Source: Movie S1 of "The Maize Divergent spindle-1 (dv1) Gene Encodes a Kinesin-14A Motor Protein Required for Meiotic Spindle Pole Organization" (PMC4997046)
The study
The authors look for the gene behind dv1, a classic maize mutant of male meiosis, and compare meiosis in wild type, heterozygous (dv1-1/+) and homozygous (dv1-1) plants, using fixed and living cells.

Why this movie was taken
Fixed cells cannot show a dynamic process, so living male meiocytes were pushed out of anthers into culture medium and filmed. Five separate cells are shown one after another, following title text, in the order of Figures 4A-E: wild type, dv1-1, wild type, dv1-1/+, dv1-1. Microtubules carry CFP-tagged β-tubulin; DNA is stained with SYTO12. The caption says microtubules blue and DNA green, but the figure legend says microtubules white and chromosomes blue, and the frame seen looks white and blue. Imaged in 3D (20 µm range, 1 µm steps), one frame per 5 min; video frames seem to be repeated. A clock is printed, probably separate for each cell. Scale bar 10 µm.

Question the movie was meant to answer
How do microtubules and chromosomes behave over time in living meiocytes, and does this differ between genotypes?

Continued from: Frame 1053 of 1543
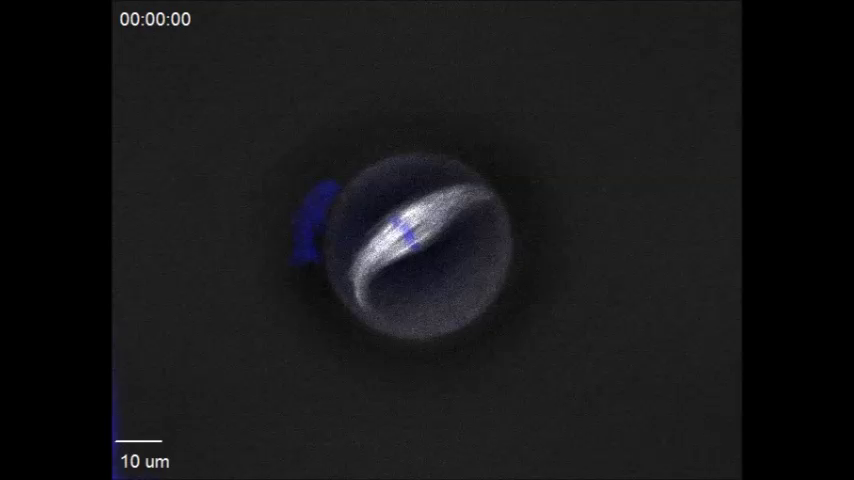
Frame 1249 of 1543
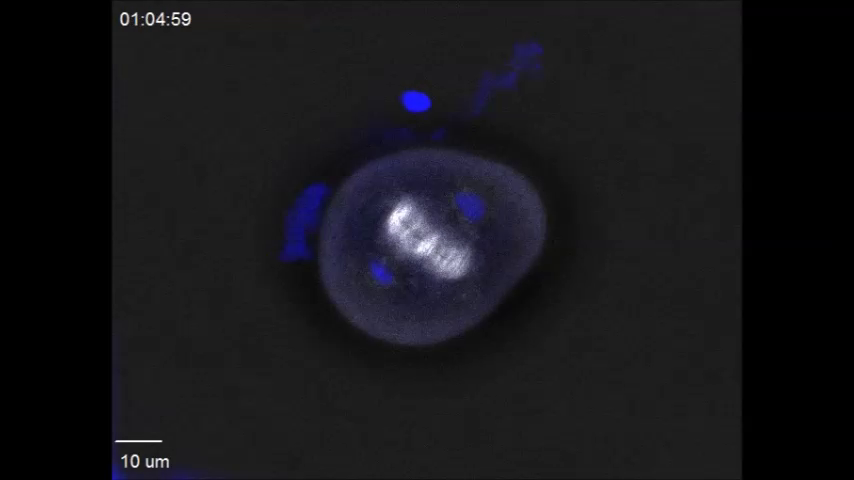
The dv1-1/+ meiocyte completes anaphase I on its bent spindle and begins cytokinesis, so imperfectly compact poles do not prevent segregation into two similar sets here. The SYTO12 plate is still undivided at 20 minutes; by 25 minutes two sets stand about 10 µm apart, and by 30 minutes about 19 µm, as compact plates with no visible laggards and straight CFP-β-tubulin fibres between them. Curved remnants still trail beyond both sets, suggesting the polar fibres extend past where chromosomes stop.

By 35 minutes the bridging fibres are nearly gone, and by 40 the tails too; microtubules surround each set, and the sets have closed to roughly 14 µm. Loss of the bridge may let them recoil, or new microtubules may pull them back, though tilt could mimic this. A few midzone fibres then thicken into a phragmoplast that is a solid disc only at 50–55 minutes, about 25–30 minutes after the homologues parted against 10–15 in the second wild-type cell. It is about 21 µm wide by 65 minutes, still short of the cortex, while the nuclei move to about 24 µm apart.

One normal allele thus seems to support division, though one cell cannot exclude a mild dosage effect. The cell also broadens and bulges beside one nucleus, perhaps from elongation or osmotic swelling.

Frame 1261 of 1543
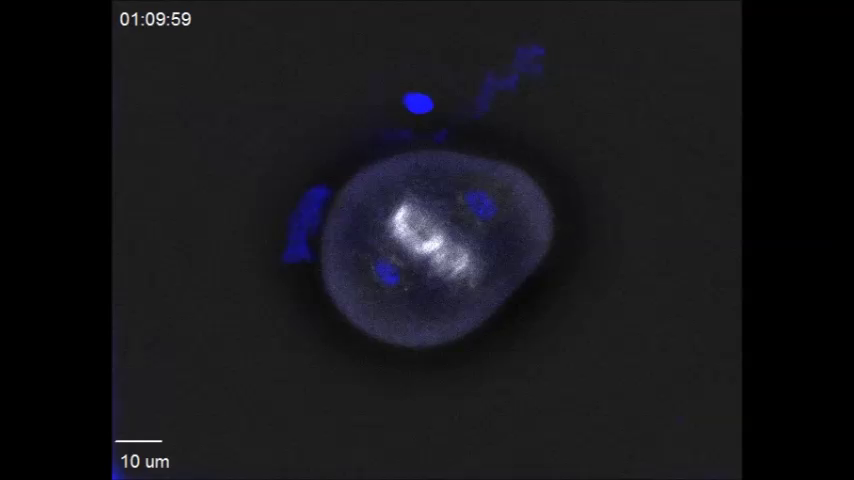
The dv1-1/+ meiocyte has begun to take down parts of its phragmoplast, unevenly, about 45 minutes after its homologues parted. Over these five minutes CFP-β-tubulin thins between one edge and the middle and becomes patchier in the other half, while dense patches remain at that edge and near the centre. Microtubules are probably disassembling where cell-plate material has arrived. The second wild-type cell had cleared its centre by a similar interval after anaphase, but here a central patch persists, so the clearing is not yet a simple ring. The late start of this phragmoplast may explain that, since the array itself is younger. It widens by at most 1–2 µm and stays well short of the cortex.

The two SYTO12-marked nuclei remain about 24–25 µm apart but look slightly larger and mottled, which fits early chromatin decondensation in telophase, though a focus shift could contribute. A faint tubulin haze around each may be new nucleus-associated microtubules. So far, one normal allele still seems to support this stage.

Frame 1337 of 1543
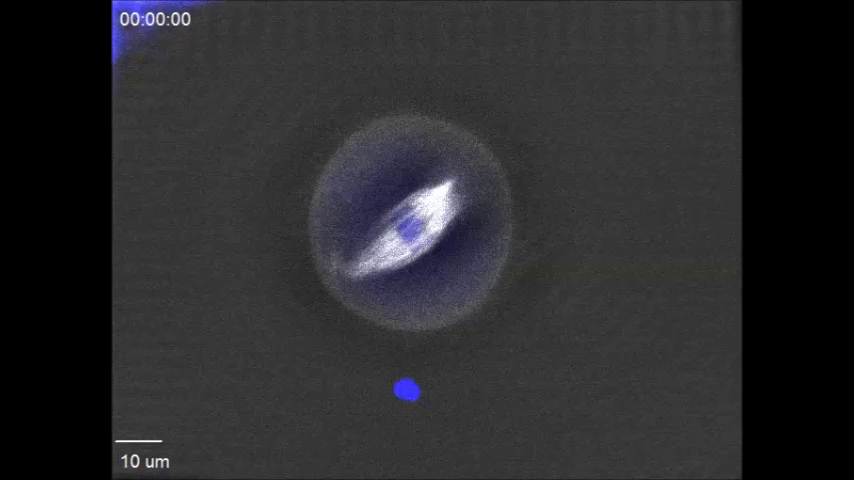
The second dv1-1 meiocyte has gathered its microtubules into one bipolar, largely tapered spindle, much closer to wild type than the first mutant cell. In this round, undivided cell, probably in late prometaphase or metaphase I, CFP-β-tubulin forms a body about 30 µm long, within the range of the second wild-type cell. SYTO12 marks a patch near mid-spindle, with a fainter extension to one side, so most bivalents have probably congressed.

The ends are not equally neat: one comes to a sharp but off-centre tip beside a broad shoulder, and the other is narrow, slightly blunt and close to the cortex. Partial minus-end gathering, perhaps by redundant motors as in Arabidopsis, where two related kinesin-14s share pole convergence (PMC9380777), could produce this, though a tilted spindle could look similar.

The dv1-1 defect therefore looks variable rather than absolute. As the clock reads zero, culture age may have worsened the first mutant cell. The dv1-1/+ cell left view with cytokinesis unfinished.

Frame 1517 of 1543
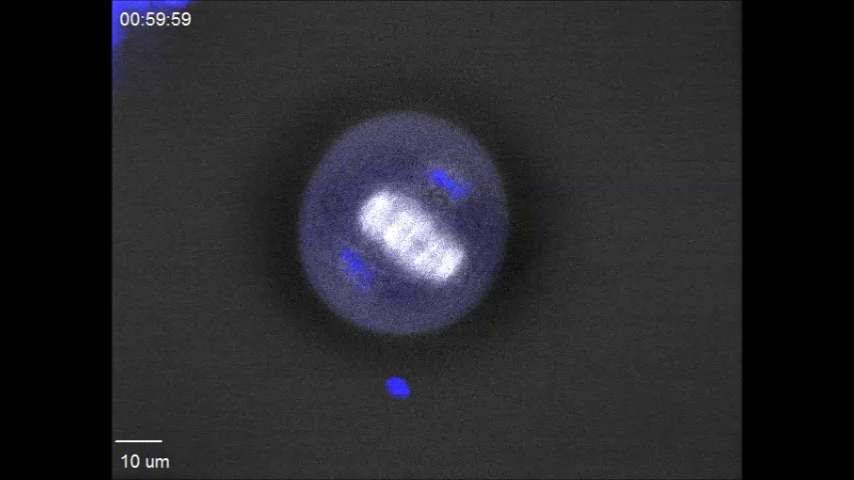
The dv1-1 meiocyte parts its homologues on poles that open during anaphase I, so the chromosomes of each set arrive scattered, and it still goes on to build a phragmoplast. By 10 minutes SYTO12 sets stand about 13 µm apart on a spindle lengthened from 30 to about 35 µm; one pole still tapers, but at the other the CFP-β-tubulin fibres splay, and a small chromosome patch lies off-axis there. By 15 minutes the sets are about 24 µm apart and both poles are blunt, roughly 8–10 µm across just behind the tips. Each set is several separate clumps, spread 5–6 µm along the axis against about 2.5 µm for the plates of the dv1-1/+ cell. Kinetochore fibres whose minus ends diverge would draw chromosomes to different points, so anaphase probably exposes weak pole crosslinking that metaphase partly hid.

Several bent fibres still span the midzone at 15 minutes, and only one thin, curved bundle at 20. The sets then draw back to about 16 µm by 35 minutes as microtubules radiate around each, and their clumps gather into two curved bands, repeating the dv1-1/+ recoil. The midzone refills late and off-centre, becoming dense only at 40–45 minutes; the phragmoplast reaches about 24 µm wide by one hour, still solid and short of the cortex, pushing or accompanying the sets to 26 µm. No extra nuclei are visible, though small chromosome losses could be missed.

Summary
Maize male meiocytes build spindles without centrosomes: crosslinkers and sliding motors bundle microtubules, while minus-end motors gather them into poles; other work identifies DV1 as such a motor, a kinesin-14 (PMC9031645). All five cells were filmed after assembly had begun, and each clock appears separate. The first wild-type cell kept a tapered spindle from about 37 min to 1 h 27 min without dividing. The first dv1-1 cell (3 h 50 min to 4 h 55 min) merged scattered bundles and aligned its chromosomes, but its ends stayed broad and no anaphase was seen. The second wild-type cell sharpened its poles, began anaphase I by 2 h 05 min, and had a phragmoplast cleared at its centre by 2 h 55 min. The dv1-1/+ cell began to segregate between 20 and 25 min on a long, bent spindle. The second dv1-1 cell, nearly tapered at first, segregated by 10 min; by 15 min both poles were blunt and its chromosomes lay in scattered clumps, yet it held a dense phragmoplast at one hour. No cell finished cytokinesis or reached meiosis II.

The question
The movie answers this partly. Pole organisation differs: both wild-type spindles taper (frames 213–365, 713–845), while one dv1-1 spindle stays unfocused (429–621) and the other opens at both poles during anaphase (1337–1517). The dv1-1/+ spindle is bundled but bent (1053–1249). Chromosome alignment occurs in every genotype, and two sets form in all three cells that divide (845–981, 1053–1249, 1337–1517), as compact plates in wild type and dv1-1/+ but as loose clumps in dv1-1. The defect thus looks variable and mainly concerns gathering and holding minus ends. Disordered early arrays alone are weak evidence, because about 61% of wild-type maize meiocytes form and then correct them (PMC9031645). With one or two cells per genotype, later filming of the worst mutant and no visible assembly from the start, the movie cannot establish frequency, cause, dosage or final products.

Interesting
1. Chromosome sets draw back after anaphase in dv1-1/+ (about 19 to 14 µm) and dv1-1 (24 to 16 µm), then move apart as the phragmoplast grows, whereas the dividing wild-type cell shows no such dip. In the study's other movie, three dv1-1/+ cells fall back by about 4 µm and a wild-type cell by under 2 µm. Overlong spindles may carry chromosomes too far, so that they recoil when the midzone is lost. I am confident of the movement, less of the cause. 3D kinetochore tracking across genotypes, with brief microtubule depolymerisation after anaphase, would test this.

2. The phragmoplast starts late when a dv1-1 allele is present. A solid midzone array appears 10–15 minutes after homologues part in wild type, but about 25–30 minutes after in dv1-1/+ and 30–35 in dv1-1. The late clearing of its centre may simply follow from this, rather than from slower cell-plate delivery. Chromosomes and fibres may have to return to the middle before antiparallel overlap can re-form. Confidence is moderate for the delay, low for the cause; imaging a MAP65 or vesicle marker with tubulin in many cells would help.

3. The dv1-1/+ spindle spans about 37 µm and curves near the cortex, perhaps because weak pole gathering leaves outward sliding unbalanced. Long or bent spindles recur in several other dv1-1/+ cells of the study, while its two other wild-type spindles are shorter and straighter, so a dosage effect is plausible but not proven. Measuring spindle length and curvature in sibling genotypes, or partly inhibiting kinesin-5, would test it.

